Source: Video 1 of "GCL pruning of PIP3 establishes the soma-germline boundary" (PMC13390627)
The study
The authors use genetics, optogenetics and live imaging to ask how signalling by the receptor tyrosine kinase Torso, and its removal by the germplasm protein germ cell-less (GCL), affects the formation of primordial germ cells at the posterior pole of the early embryo.

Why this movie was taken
To view two membrane phosphoinositides in the same living embryo. The mother expressed both sensors; no mutation or treatment is stated. Top: GFP:Grp1[PH], a PIP3 sensor. Middle: PLCγ[PH]:mCherry, a PIP2 sensor. Both appear in a heat-type colour scale (dark blue low, yellow high). Bottom: merge, PIP3 sensor green, PIP2 sensor magenta. One embryo mounted on its side, single plane roughly through the middle. It starts in nuclear cycle 10, before primordial germ cells form. One frame every 30 s; printed clock 00:00 to 19:00 (min:s). Scale bar 50 µm according to the caption. Orientation is not stated for this movie; the paper's other side views put anterior left, posterior right.

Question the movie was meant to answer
Where is each sensor found along the embryo's edge, and does this change over time?

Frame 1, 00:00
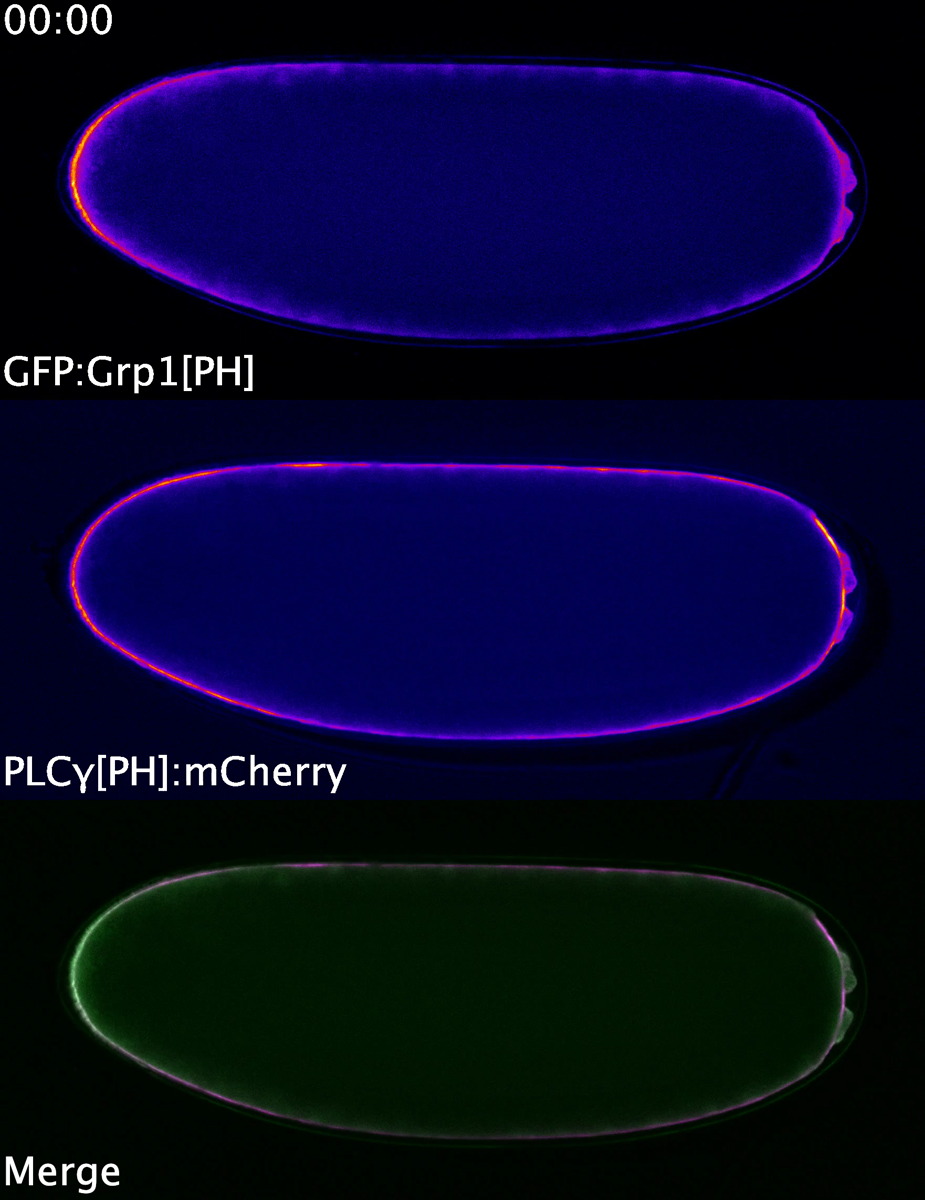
The embryo is a syncytium: its dividing nuclei share one cytoplasm beneath a continuous plasma membrane. PI3-kinase phosphorylates PIP2 to PIP3 in that membrane, and PTEN reverses the step, so each sensor's position reports the local balance. From other work, the receptor Torso is made all around the embryo but activated at both poles. At the posterior, germ plasm supplies GCL, which directs Torso's degradation and lets membrane buds pinch off as primordial germ cells. Receptor tyrosine kinases commonly recruit PI3-kinase, so PIP3 might mark where Torso signals; the movie tests the lipid pattern, not that cause.

The embryo is already polarised. The PIP3 sensor is strongest at the smooth pole, probably anterior, and fades along both flanks. The opposite pole carries two small protrusions, most likely early pole buds, which would make it posterior; PIP3 there is above flank level but well below the anterior. PIP2 instead lines the whole circumference, with brighter stretches beside and beneath the buds, so the anterior PIP3 bias is not simply a matter of more membrane there. The haze beneath the membrane is probably unbound sensor in yolk-poor cortical cytoplasm. No separate germ cells are evident yet.

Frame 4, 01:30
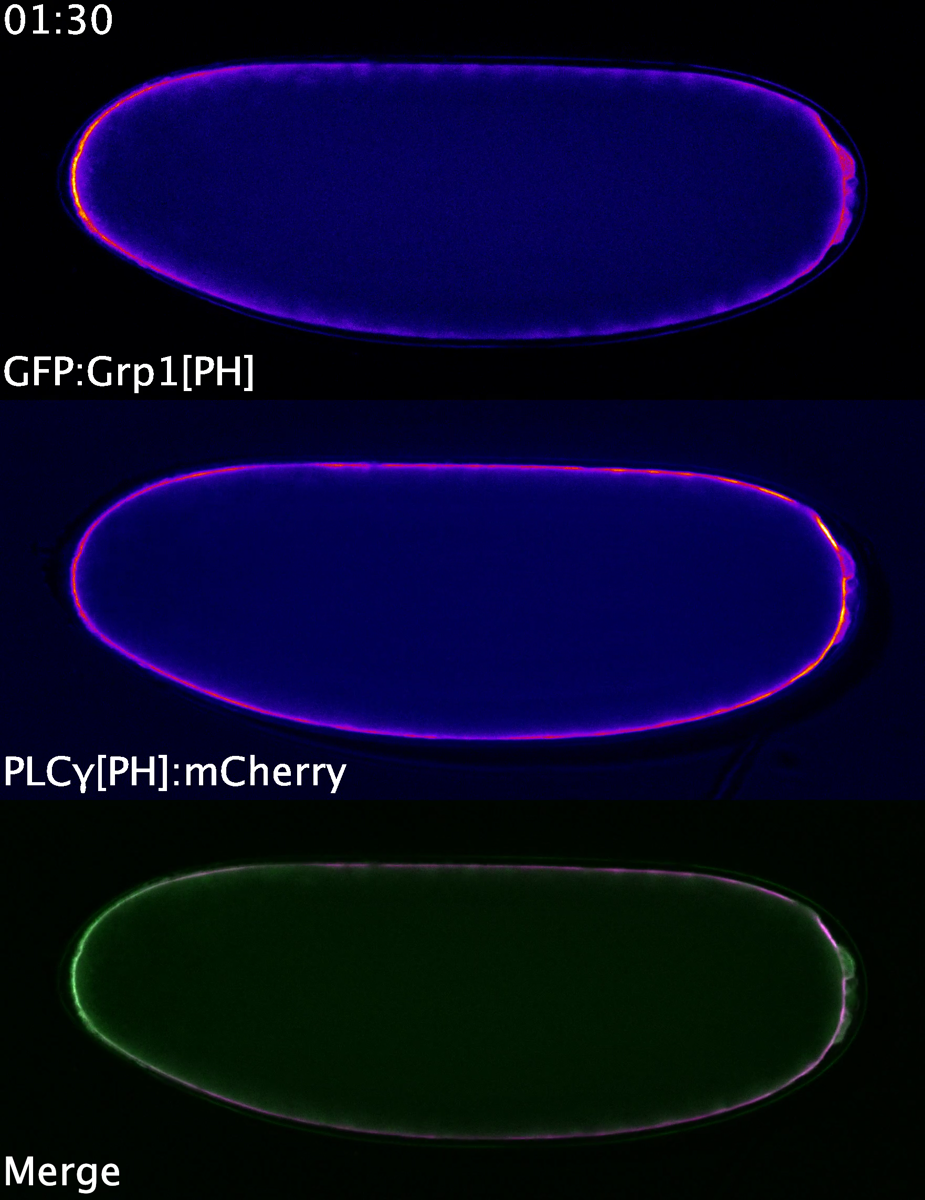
The embryo's cortex is flowing away from the anterior, and the two lipid patterns diverge as it does: PIP2 sensor shifts toward the posterior while PIP3 stays concentrated at the anterior. PIP2 sensor fades steadily over the anterior cap and nearby flanks but brightens along the posterior flanks beside the buds. Fine features of both sensors slide posteriorly together along both flanks, by up to 3–4% of embryo length, which a front of lipid turnover alone would not produce. Because anterior PIP3 sensor does not fall with PIP2, simple membrane loss or focus drift is a poor explanation. Conversion of PIP2 to PIP3 is also unlikely to suffice, since PIP2 sensor drops where PIP3 is low. Lipid turnover may still add to the PIP2 loss.

At the posterior, the buds broaden and become less distinct, and PIP3 sensor rises modestly in them, especially in one. The actin-supported cortex is probably remodelling; none has pinched off. Thicker or folded membrane in the plane could also account for that local rise.

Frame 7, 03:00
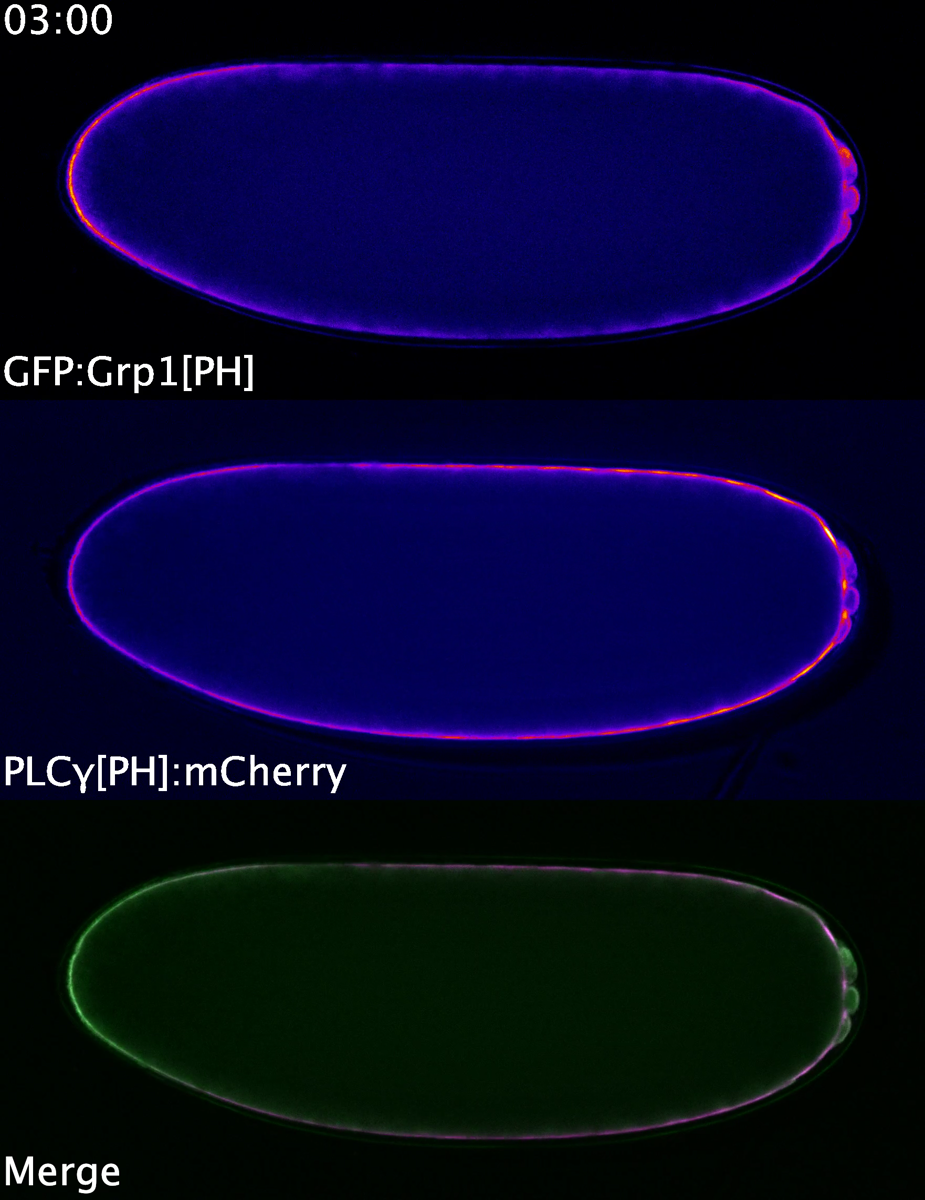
The posterior cortex is now resolving into rounded pole buds: two lobes sharpen first, and by 03:00 three dome-shaped buds stand side by side. Centrosome-organised actin caps are known to drive such bulging, but neither is labelled here, and the buds still appear attached. PIP3 sensor rises locally at the posterior, most clearly at the base and edge of one outer bud. PIP2 sensor is dimmer over the buds than on the neighbouring flank and at spots beneath them, where folded or apposed membrane could concentrate signal.

The anterior keeps its PIP3 cap, though the signal at the very tip falls by about 15%, while PIP2 sensor weakens further, so the two lipids now favour opposite ends. On one flank, the PIP2-rich stretch retreats posteriorly by about 5% of embryo length, and the posterior PIP2 breaks into short streaks. Fine features of both sensors travel the same way by about 3%, so cortical flow carrying membrane explains much of that retreat, with local loss of PIP2 perhaps adding the rest. The flow is already slowing by 03:00.

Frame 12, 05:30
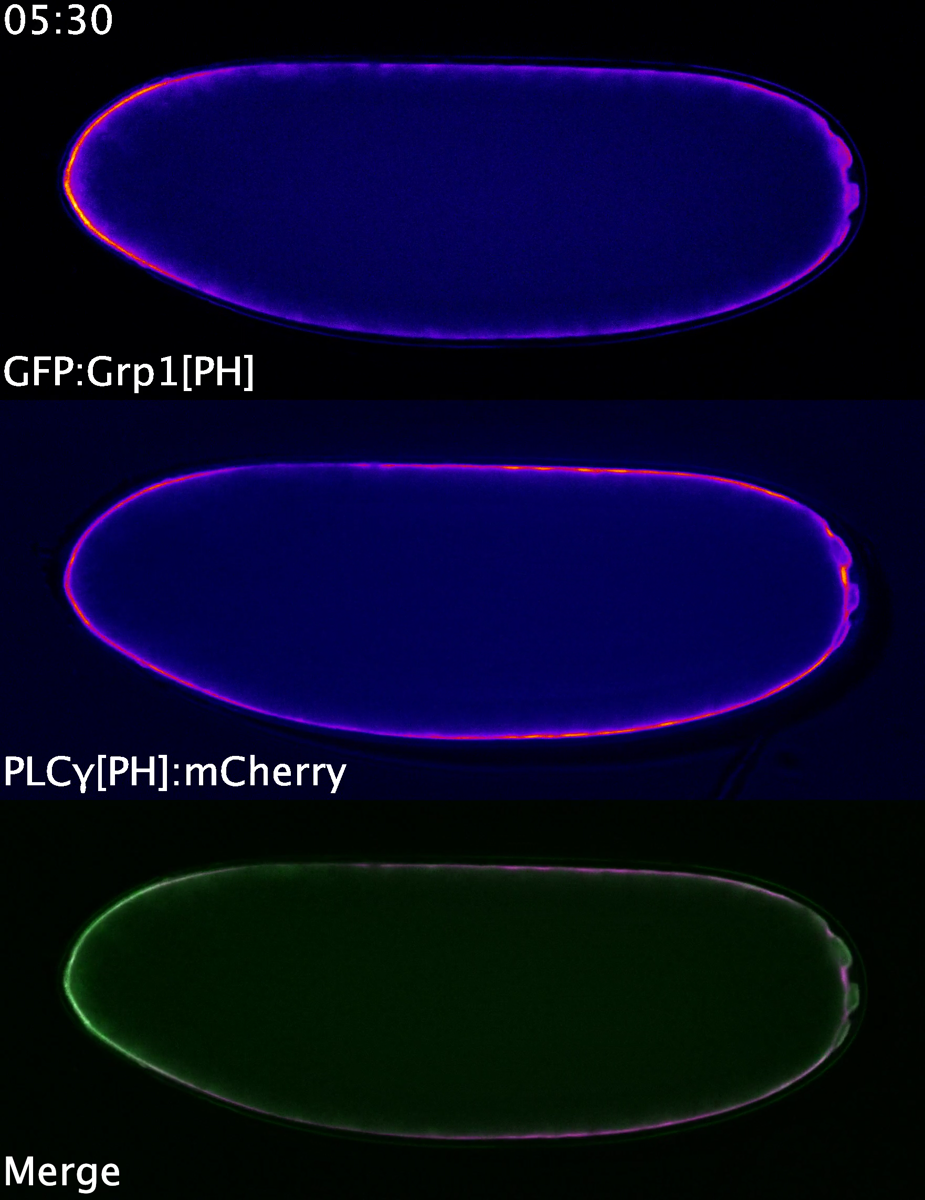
The anterior cortex is now gaining both phosphoinositides. From about 04:00 the PIP3 cap brightens and extends down both flanks, while PIP2 sensor, dim at 03:00, recovers over the same cap. The earlier PIP2 loss was therefore temporary, not a steady separation of the two lipids. Because both sensors rise together, conversion of PIP2 to PIP3 cannot explain the change alone; renewed PIP2 supply alongside PI3-kinase activity could. The anterior pole also becomes slightly more pointed, so cortical remodelling that packs more membrane into the plane might contribute.

At the posterior, the pole buds lose their round outlines and become flatter and angular, the outer bud's PIP3 sensor dims, and the brightest PIP2 stretch beside the buds fades. PIP2 streaks persist on the posterior flanks and between buds. The flank's PIP2 boundary has stopped retreating posteriorly, so any flow has paused or reversed. Cell-cycle control of the cortex, perhaps at mitotic entry, would fit, but nuclei are not labelled. No bud has visibly pinched off.

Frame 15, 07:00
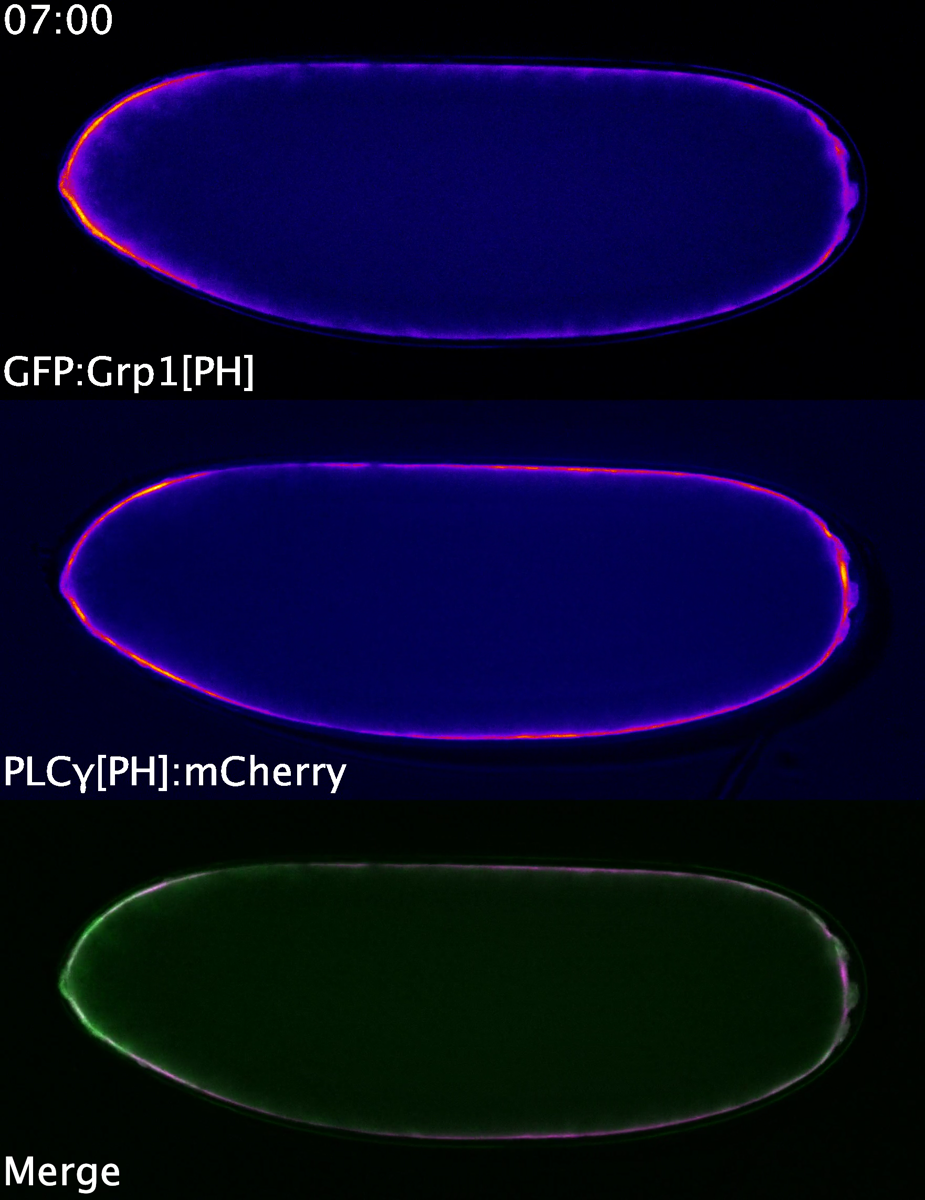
The anterior cortex continues to gain PIP2 while reshaping into a blunt point, and the two lipids do not fill it identically. PIP2 sensor brightens steadily on both shoulders, most strongly toward the outer reach of the PIP3 cap. The PIP3 sensor stays strongest closer to the pole, on either side of the tip, while the tip itself is no longer its peak. Both lipids can thus be abundant in one region, probably under different local controls.

On one flank, the PIP2-rich stretch now creeps anteriorly by a few percent of embryo length as the tip pushes outward. This favours reversal of the earlier flow over a mere pause. Cyclic relaxation and contraction of the actomyosin cortex could drive both, though no cortical marker tests it.

At the posterior, the pole buds flatten further, with little change in PIP3. PIP2 sensor brightens along the cortex beneath them, perhaps where membranes fold together. No bud has pinched off.

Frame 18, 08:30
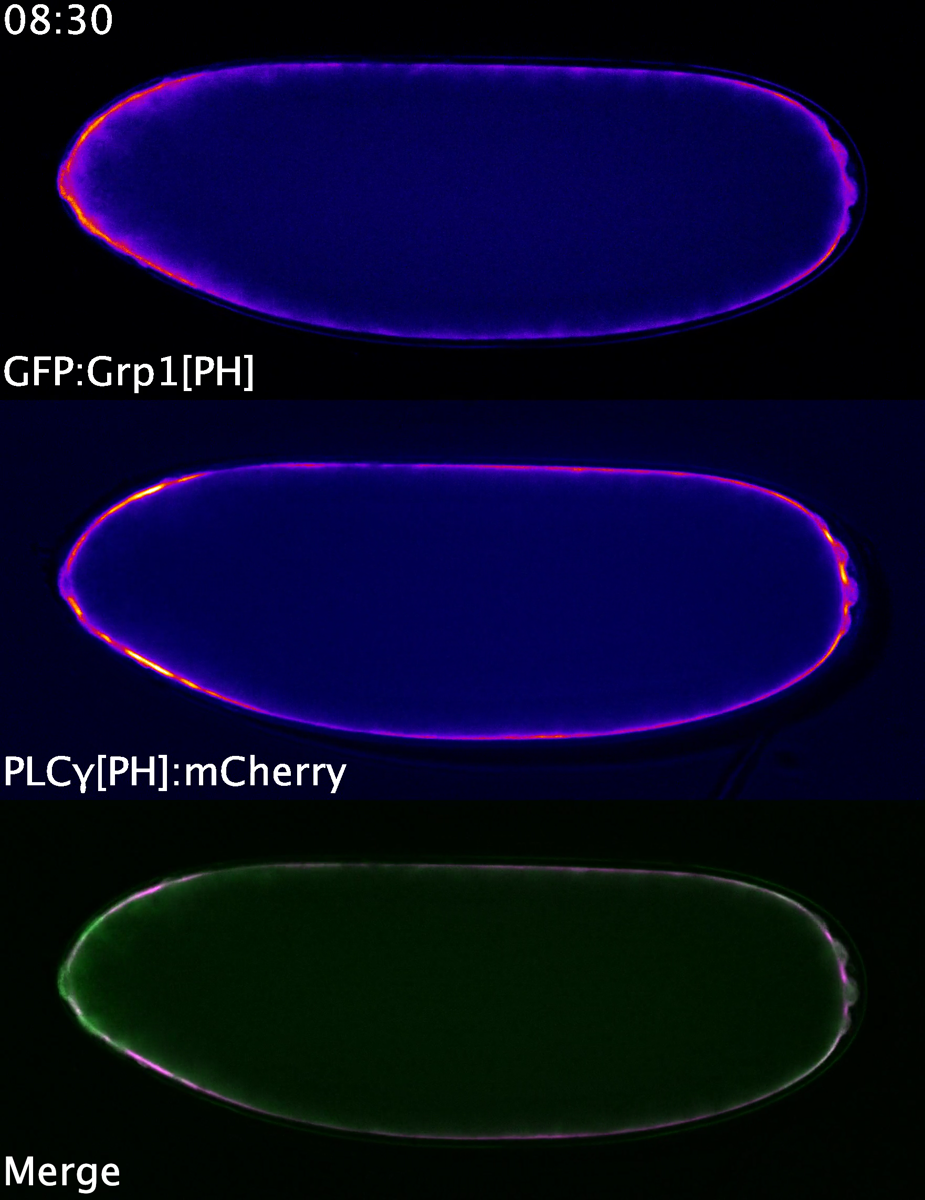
The embryo's cortex is still streaming toward the anterior. On both flanks, streaks between the shoulder and mid-embryo slide anteriorly at 1–3% of embryo length per minute, whereas the PIP2-rich patches on the shoulders hardly move, so incoming cortex is probably being packed against them. PIP2 sensor intensifies into streaks on both shoulders and fades along mid-flank, as this would predict, although local PIP2 synthesis could add to it. Near the posterior the drift runs the other way, toward the buds, so the cortex is being stretched between.

At the anterior, the point blunts and the shoulders become slightly bumpy, perhaps over actin caps or as folds in compressed cortex. The PIP3 cap's membrane signal softens while the haze beneath it thickens, suggesting that sensor is leaving the membrane or that yolk-poor cytoplasm is deepening.

At the posterior, about three low pole buds remain, with little net change in how far they protrude; their outlines are less angular. PIP2 sensor breaks into bright spots between them, where neighbouring membranes probably fold together. PIP3 sensor stays modest over the buds but rises on one adjacent flank. No bud has clearly pinched off.

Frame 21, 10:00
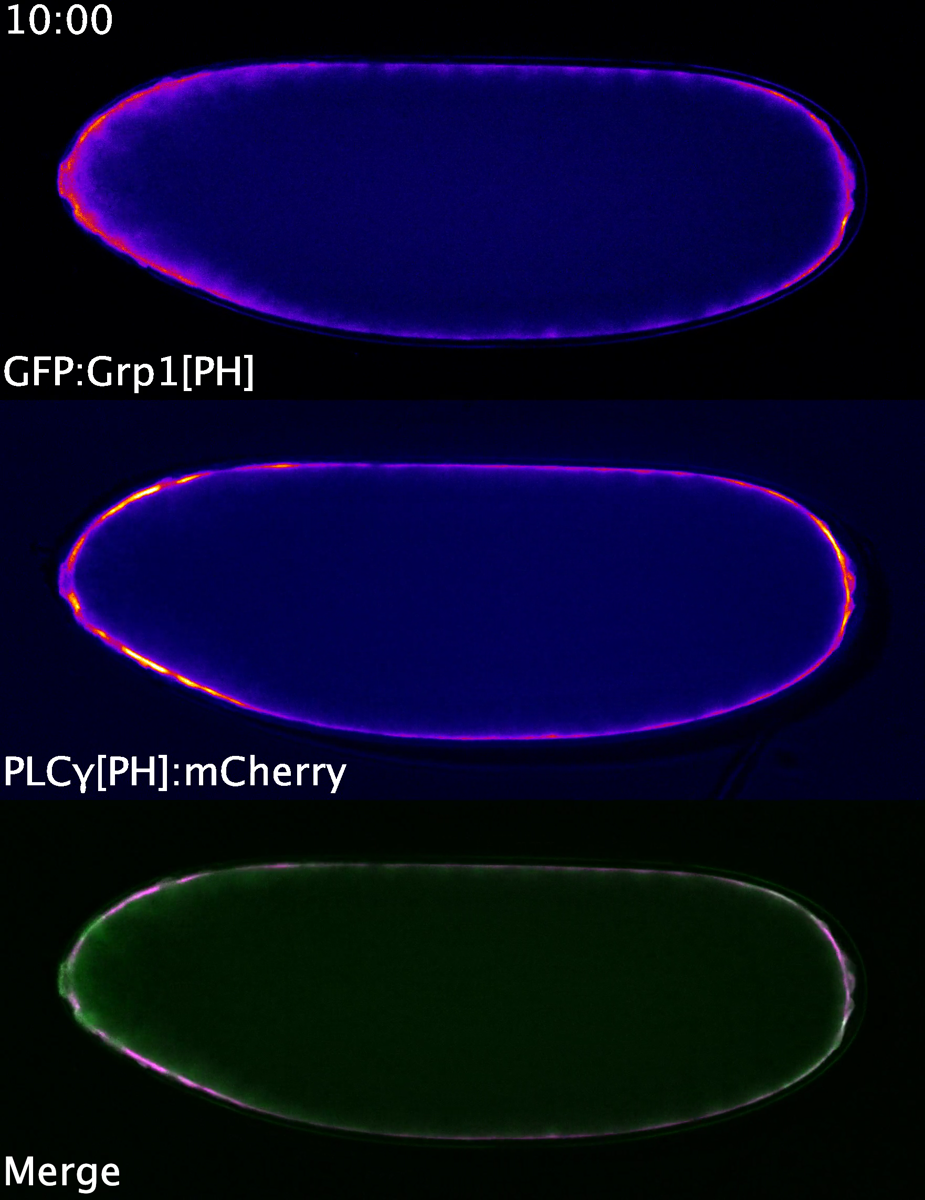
The cortex is drawing its pole buds back while it keeps flowing toward the anterior. The buds briefly gain a small extra lobe at 09:00–09:30, then subside into low, angular bulges, and the PIP2-rich cortex beneath them changes from separate spots into a nearly continuous line, brightest toward one flank. PIP3 sensor stays modest over most buds but brightens locally at the outer edge of the group, where membrane may be folded. No bud has visibly pinched off.

On one flank, a PIP2 streak brightens as it creeps anteriorly by about 3% of embryo length, while the shoulder streaks stay put, so cortex is still bunching near the shoulders, more slowly than before. Close to the posterior, the cortex drifts toward the pole by about 1%, which could help to gather the PIP2-rich membrane there. The anterior surface grows bumpier and its tip blunter. PIP3 sensor is now less sharply confined to the membrane, with deeper haze beneath, consistent with sensor release or thicker yolk-poor cytoplasm.

